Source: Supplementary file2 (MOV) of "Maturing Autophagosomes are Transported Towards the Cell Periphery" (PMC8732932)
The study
The authors express fluorescently tagged A53T mutant α-synuclein (aggregation-prone, linked to Parkinson's disease), the autophagosome marker LC3 and the lysosome marker LAMP1 in cultured cells, and use microscopy to study where vesicles and aggregates lie and how they move during aggregate clearance.

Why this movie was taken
To track single particles in a living HEK293T cell expressing LAMP1-EGFP (green, lysosomal compartments) and mCherry-tagged A53T-α-synuclein (red; diffuse in the cytosol, and in puncta that may be free aggregates or inside vesicles). Particles with both labels appear yellow and are taken as autolysosomes. Single merged panel. Arrowheads: white, a small LAMP1-only particle; yellow, a large particle with both labels; pink, a cluster of puncta. Fluorescence microscope, 60x oil objective, 37 °C, 18–20 h after transfection. Per the methods, both channels were imaged twice per second for 2 min 30 s; no clock is printed. Scale bar 5 µm.

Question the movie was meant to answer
Do the marked particles change position during the recording and, if so, how far and in which directions relative to the nucleus and cell edge?

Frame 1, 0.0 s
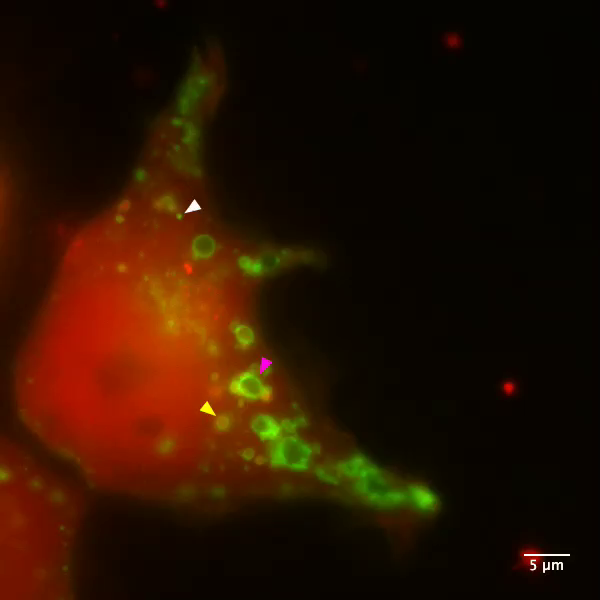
This HEK293T cell is handling aggregation-prone A53T α-synuclein through its lysosomal system. LAMP1 marks the limiting membranes of lysosomes and late endosomes. Autophagosomes that have engulfed protein fuse with these compartments to form autolysosomes, where hydrolases degrade the cargo. In other cells, dynein carries lysosomes along microtubules toward the centrosome and kinesins carry them outward, so position and motion influence which compartments meet and fuse. The recording asks whether small lysosomes, large cargo-bearing particles and clusters differ in mobility.

At the start, most α-synuclein is still soluble, filling the cytosol and probably the nucleus, where darker patches look like excluded nucleoli. LAMP1 compartments range from submicron puncta to rings over 2 µm wide, probably swollen endolysosomes, perhaps enlarged by overexpression. They crowd the protrusions and the cytoplasm between nucleus and cell edge, while a hazier group beside the nucleus may mark the Golgi–centrosome region.

The small LAMP1-only particle lies near the base of one protrusion; the double-labelled particle sits close to the nucleus, consistent with an autolysosome, although overlap with out-of-focus cytosolic α-synuclein could contribute. The cluster surrounds a LAMP1 ring, with α-synuclein-rich puncta against it. A bright α-synuclein body without evident LAMP1 may be a free aggregate or lie in an unlabelled vesicle. Motion cannot yet be judged.

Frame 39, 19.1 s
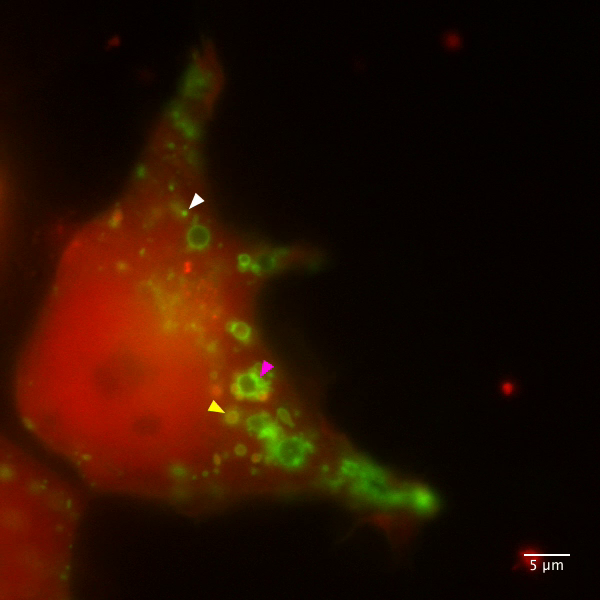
The large double-labelled particle is carried outward, away from the nucleus and toward the LAMP1 ring groups near the cell edge. It covers about 1.2 µm, nearly all in the first 6–10 s (roughly 0.2 µm/s), then stalls and slips back slightly. The nucleoli stay in place, so this is not whole-cell drift. A short run and stall suit brief kinesin pulling against dynein or tethers, although a neighbouring organelle could have dragged it. It keeps both labels as it leaves the brighter perinuclear α-synuclein, which favours an autolysosome over out-of-focus overlap.

An unmarked compartment, about 1.5 µm long, α-synuclein-rich and also LAMP1-positive, moves much faster. It runs about 3.7 µm from the nuclear side toward the cell margin at 3.5–7 s (roughly 1 µm/s) and fades there. A similar body appears on that path at 17 s, heading back. In other cells, lysosomes in active transport have median speeds near 0.6 µm/s (PMC3908945), so motor transport is likely.

The small LAMP1-only particle ends only about 0.7 µm away. A LAMP1 ring over 2 µm wide shifts about 1 µm toward the upper protrusion's base. The cluster barely moves, but its peripheral puncta rearrange, consistent with docked or crowded compartments. No fusion is evident.

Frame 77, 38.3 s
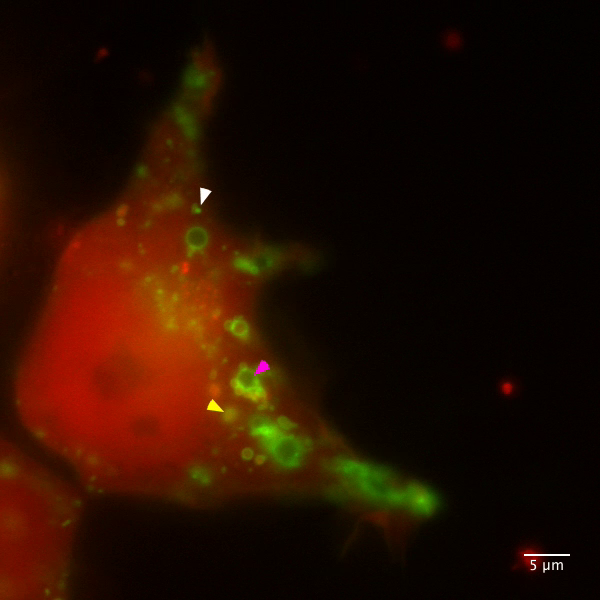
The small LAMP1-only lysosome now becomes the most mobile of the three marked structures. It darts about 1 µm toward the middle of the protrusion base, where a hazy LAMP1 patch hides it at about 20–24.5 s, so its identity there is less certain. It re-emerges, dips toward the nearby large LAMP1 ring, then creeps toward the edge of the protrusion base. Net displacement is only about 1.5 µm. Such reversals suit alternating dynein and kinesin pulling or loose tethering. From about 28 s a dimmer LAMP1 compartment lies against it and stays in contact as it moves, so the two may be docked.

The unmarked α-synuclein-rich, LAMP1-positive compartment completes its return run toward the nuclear side, about 4.7 µm from 17 to 24 s (roughly 0.7 µm/s), then fades. It nearly retraces the outward path, as expected if one carrier shuttled along one track, though it was out of view between the runs.

The double-labelled particle stays within about half a micron, so its earlier outward run has not resumed. The cluster's ring shifts similarly little while its surrounding puncta keep rearranging, and the large LAMP1 ring is nearly stationary. The presumed free α-synuclein body also hardly moves, as expected for an object without sustained motor transport.

The hazy perinuclear group now resolves partly into separate LAMP1 puncta, probably through a focus shift, favouring clustered lysosomes over Golgi alone.

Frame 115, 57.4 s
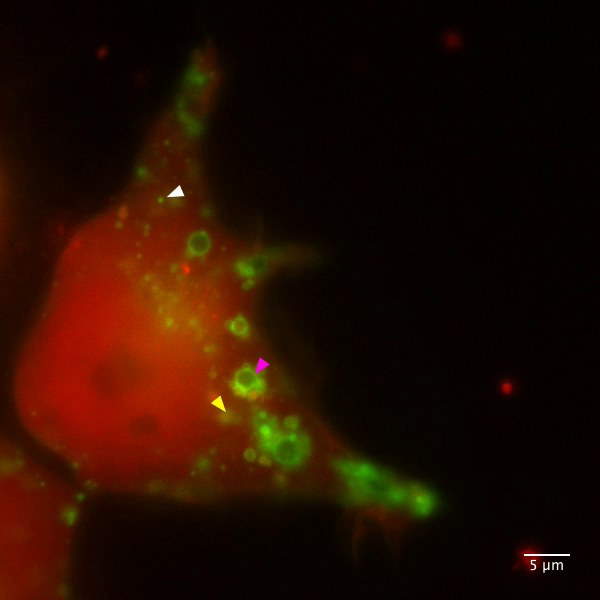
The small LAMP1-only lysosome now makes its longest journey, crossing the base of the upper protrusion from near one cell edge toward the other side, about 4 µm net. It breaks from the dimmer compartment it had touched for about 12 s, with no visible merger, and covers about 2 µm in one second (40.8–41.8 s). It nearly vanishes at 44–48 s, so continuity there is inferred, then advances in shorter steps and stalls. The burst suits motor transport better than the loose tethering considered earlier. Because the path skirts the nucleus, it does not reveal whether dynein or kinesin is pulling.

An elongated α-synuclein-rich, LAMP1-positive compartment, perhaps the earlier shuttling one, passes the double-labelled particle at about 41–42 s without visible fusion. It runs 6 µm or more toward the cell margin by 47 s (roughly 1.2 µm/s). Compartments carrying α-synuclein can therefore move as fast as small lysosomes usually do.

The double-labelled particle shifts nearly 1 µm during the passage and returns, and grows hazier, probably by leaving focus. The cluster's ring and the presumed free α-synuclein body barely move, while LAMP1 compartments between the cluster and the neighbouring large ring rearrange. The cluster's fading α-synuclein-rich puncta cannot be read as degradation, since shifting focus and bleaching could explain it.

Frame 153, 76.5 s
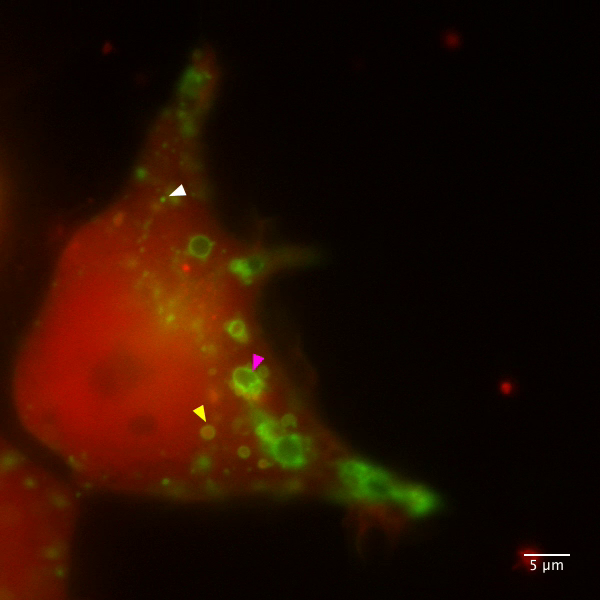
The double-labelled particle breaks out of its stall, so it was not permanently tethered or hemmed in. It first drifts about 1.5 µm toward the cluster, reaching the cluster's α-synuclein-rich margin by about 67 s. It then reverses and travels some 3.8 µm to the nuclear side of the cytoplasm, fastest at 69.5–71 s (about 0.9 µm/s). It leaves intact with both labels, so any contact produced no visible fusion. Its sharper, round outline supports the view that its earlier haziness was a focus effect.

A reversal followed by directed travel suits microtubule motors, showing that a compartment about 1.5 µm wide can still be transported; in other cells, doubling lysosome diameter left active transport speed unchanged (PMC3908945). Dynein is a natural candidate for the return, but the particle also moves away from the perinuclear lysosome group that may mark the centrosome, so the motor remains uncertain.

The small LAMP1-only lysosome now stays within about half a micron. The cluster's ring holds position while its neighbours rearrange slightly, and the presumed free α-synuclein body barely moves.

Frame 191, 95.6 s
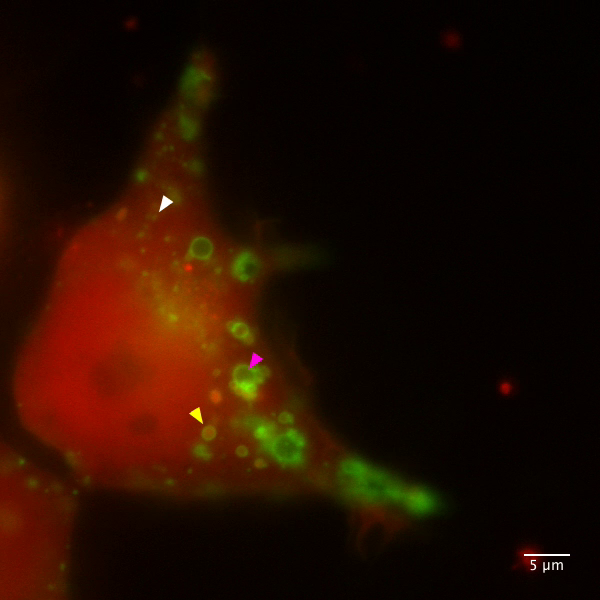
The small LAMP1-only lysosome reverses course, leaving the protrusion base for the perinuclear side. It sits still until about 84.5 s, then moves about 1.5 µm in one second. It dims and creeps on, reaching roughly 2.1 µm by 89 s, then stalls; its faintness at 86–88 s makes that part of the path less certain. The path follows a row of LAMP1 puncta leading toward the perinuclear lysosome group, so these compartments probably share a microtubule track. If that group does surround the centrosome, dynein is the likely motor.

The double-labelled particle, by contrast, stays within about 0.3 µm after its long run, so it too alternates travel with rest. Its LAMP1 rim around α-synuclein now looks clearer, supporting an autolysosome. A neighbouring LAMP1 compartment moves about 1 µm closer without visible fusion.

The cluster's ring shifts only about half a micron while LAMP1 puncta become more prominent along its formerly α-synuclein-rich margin; this may be regrouping or focus, and does not show clearance. Lysosomes at the side protrusion draw together around one dark lumen, but stacking cannot be told from fusion. The presumed free α-synuclein body hardly moves.

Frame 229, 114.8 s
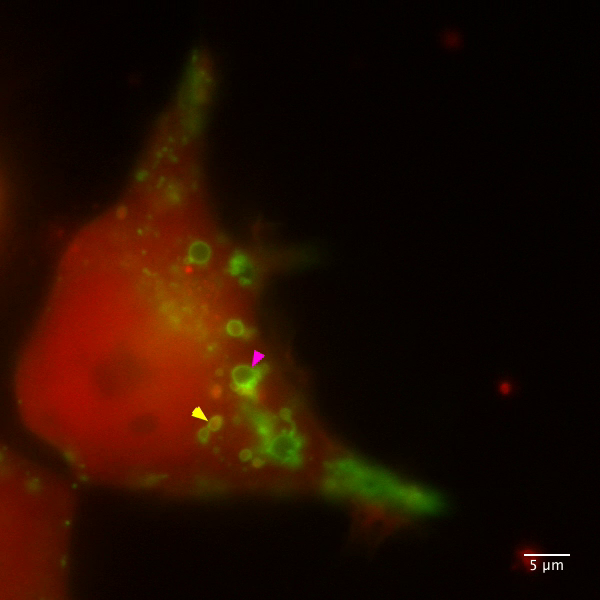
The double-labelled particle, probably an autolysosome, is caught up by a neighbouring LAMP1 compartment as it starts to move. Both stay beside the nucleus, about 2.3 µm apart centre to centre, until about 109 s. The particle then begins to creep toward the cluster side, and at about 110–111 s the neighbour jumps some 1.1 µm up against it. The particle covers about 1.3 µm by 114.8 s (roughly 0.2 µm/s), partly retracing its earlier path, while the neighbour slows and their spacing opens again from about 1.5 to 2.1 µm. Following the same route at different speeds suggests a shared microtubule track more than a rigid tether; a push cannot be the start, since the particle was already creeping, but it could have helped. Both rims look distinct at the end, so this is close apposition without visible fusion or mixing of contents.

The small LAMP1-only lysosome can no longer be followed after about 96–98 s, most likely because it dims or leaves focus among similar puncta; its loss does not show fusion.

The cluster's ring again holds position, while the large LAMP1 ring and the presumed free α-synuclein body shift by no more than about half a micron. Lysosomes at the side protrusion regroup into a looser clump with separate puncta, which favours stacking over the fusion considered earlier.

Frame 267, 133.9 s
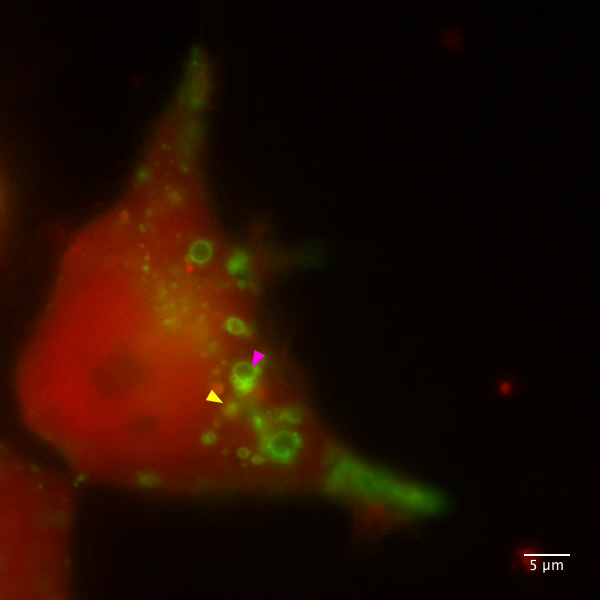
The double-labelled particle, probably an autolysosome, parts from its companion and makes another quick run toward the cluster. It covers about 1.8 µm by 117.8 s (roughly 0.6 µm/s), creeps to its closest approach near 124 s, then slips back by about half a micron, ending some 2.3 µm from its start. The companion stays beside the nucleus, so any tether between them was brief and the earlier paired movement more likely reflected a shared track or a passing push. A sudden run on its own suits motor transport, and its repeated return to this region hints at a preferred microtubule route.

The particle turns hazy as it nears the cluster, probably by leaving focus, yet remains separate, so this is approach without visible fusion or cargo clearance. The cluster's ring shifts less than half a micron while LAMP1 compartments below it rearrange. The large LAMP1 ring and the presumed free α-synuclein body stay almost in place.

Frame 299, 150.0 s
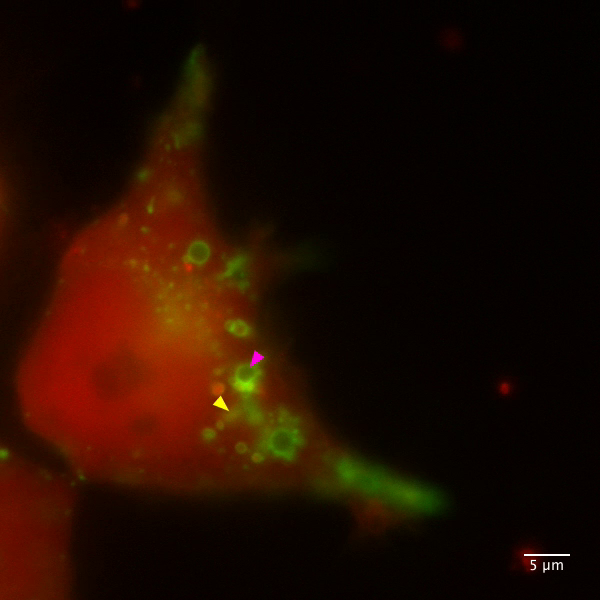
The double-labelled particle, probably an autolysosome, ends the recording without another fast run. It eases about 1.2 µm away from the cluster by 144–147 s (roughly 0.1 µm/s), then slips back by about half of that. This slow back-and-forth suits loose tethering, crowding or weak opposing motor pulls. It grows fainter among hazy LAMP1 compartments, so its final position is less certain; dimming is no evidence of cargo degradation. Its former companion shows two adjoining rims at about 137–142 s, so it is probably a docked pair, though this cannot exclude a compartment fusing or dividing.

In the upper protrusion's base, a LAMP1 compartment extends a short tail that keeps its place and shape from about 144 s to the end, which favours a tubular lysosome over blur from rapid movement. At about 148–149.5 s a small LAMP1 punctum reaches its broad end and the two become one bright spot, either docking or fusion. Lysosomes at the side protrusion spread into a looser, irregular group.

The cluster's ring, large LAMP1 ring and presumed free α-synuclein body each shift under half a micron. Over the movie, the two tracked single particles thus alternate runs and pauses, toward and away from the nucleus, while the cluster makes no such runs. None of this shows aggregate clearance.

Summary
This HEK293T cell moves LAMP1 compartments intermittently through cytoplasm filled with largely diffuse A53T α-synuclein. In other cells, dynein carries lysosomes toward the centrosome and kinesins carry them toward the periphery (PMC9452499), which helps set which compartments meet; no motor was identified here. The small LAMP1-only lysosome darted back and forth (19–38 s), crossed the upper protrusion's base with a burst of about 2 µm/s (41–57 s), paused, and returned toward the perinuclear side (84.5–89 s). It was lost after about 96–98 s. The double-labelled particle, probably an autolysosome, ran outward (0–10 s), stalled, then approached the cluster and returned to the nuclear side (57–76 s). A neighbour caught up with it briefly (109–115 s), and it ran alone toward the cluster again (by 118 s). An unmarked α-synuclein-rich, LAMP1-positive compartment made the longest fast runs, outward, back and outward again (3.5–7, 17–24 and 41–47 s). The cluster made no rapid runs, but its surrounding puncta rearranged and it drifted slowly by about 1.2–1.4 µm. No aggregate clearance was demonstrated, and no contact could be shown to be fusion; both signals fade by about a fifth overall, probably through bleaching.

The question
All three marked structures change position, to different degrees. The small lysosome travels about 4 µm across the protrusion base between 38.3 and 57.4 s, mostly skirting the nucleus, then about 2 µm toward the perinuclear side by 89 s. The double-labelled particle moves both outward and toward the nucleus, with a longest run of about 3.8 µm ending near 76.5 s. It finishes only 1–1.5 µm from its start, so net distance understates its travel. The cluster drifts about 1.2–1.4 µm along the cell margin without clear radial transport (0.0 versus 150.0 s). The movie answers clearly that they move, but only partly how far and where: one lysosome is faint at 44–48 s and later lost, focus varies, and only single examples are followed.

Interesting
1. An elongated α-synuclein-rich, LAMP1-positive compartment runs 3.7 µm outward, 4.7 µm back and about 6 µm outward, at 0.7–1.2 µm/s. The first two runs share nearly one path. This suggests a motor-driven carrier shuttling on one microtubule track. I am confident of the runs, less that it is one carrier. Microtubule labelling, nocodazole and faster z-stacks would test it.

2. The cluster, the large LAMP1 ring below it and the side-protrusion lysosomes shift about 1–2 µm, broadly inward or along the margin, while nucleoli move less than half a micron. This could reflect local edge retraction or cytoskeletal flow. I am moderately confident of the drift, not its cause. Actin and membrane labels, with lower-light controls, would test it.

3. The upper LAMP1 ring first moves away from the bright, presumed free α-synuclein body (centre spacing 3.0 to about 3.7 µm by 19–38 s), then closer, nearly touching it by 114.8 s and at 1.9 µm spacing at the end. This could be lysosome recruitment or chance crowding; the retreat first makes chance more plausible. LC3 labelling, z-stacks and correlative electron microscopy could establish contact and any enclosing membrane.

4. The double-labelled particle and its companion follow the same route at different speeds, then part with both rims visible. This suggests a shared track more than a tether. I am moderately sure of separation, but cannot exclude content exchange. Microtubule labelling, nocodazole and lumenal dye transfer would distinguish these.

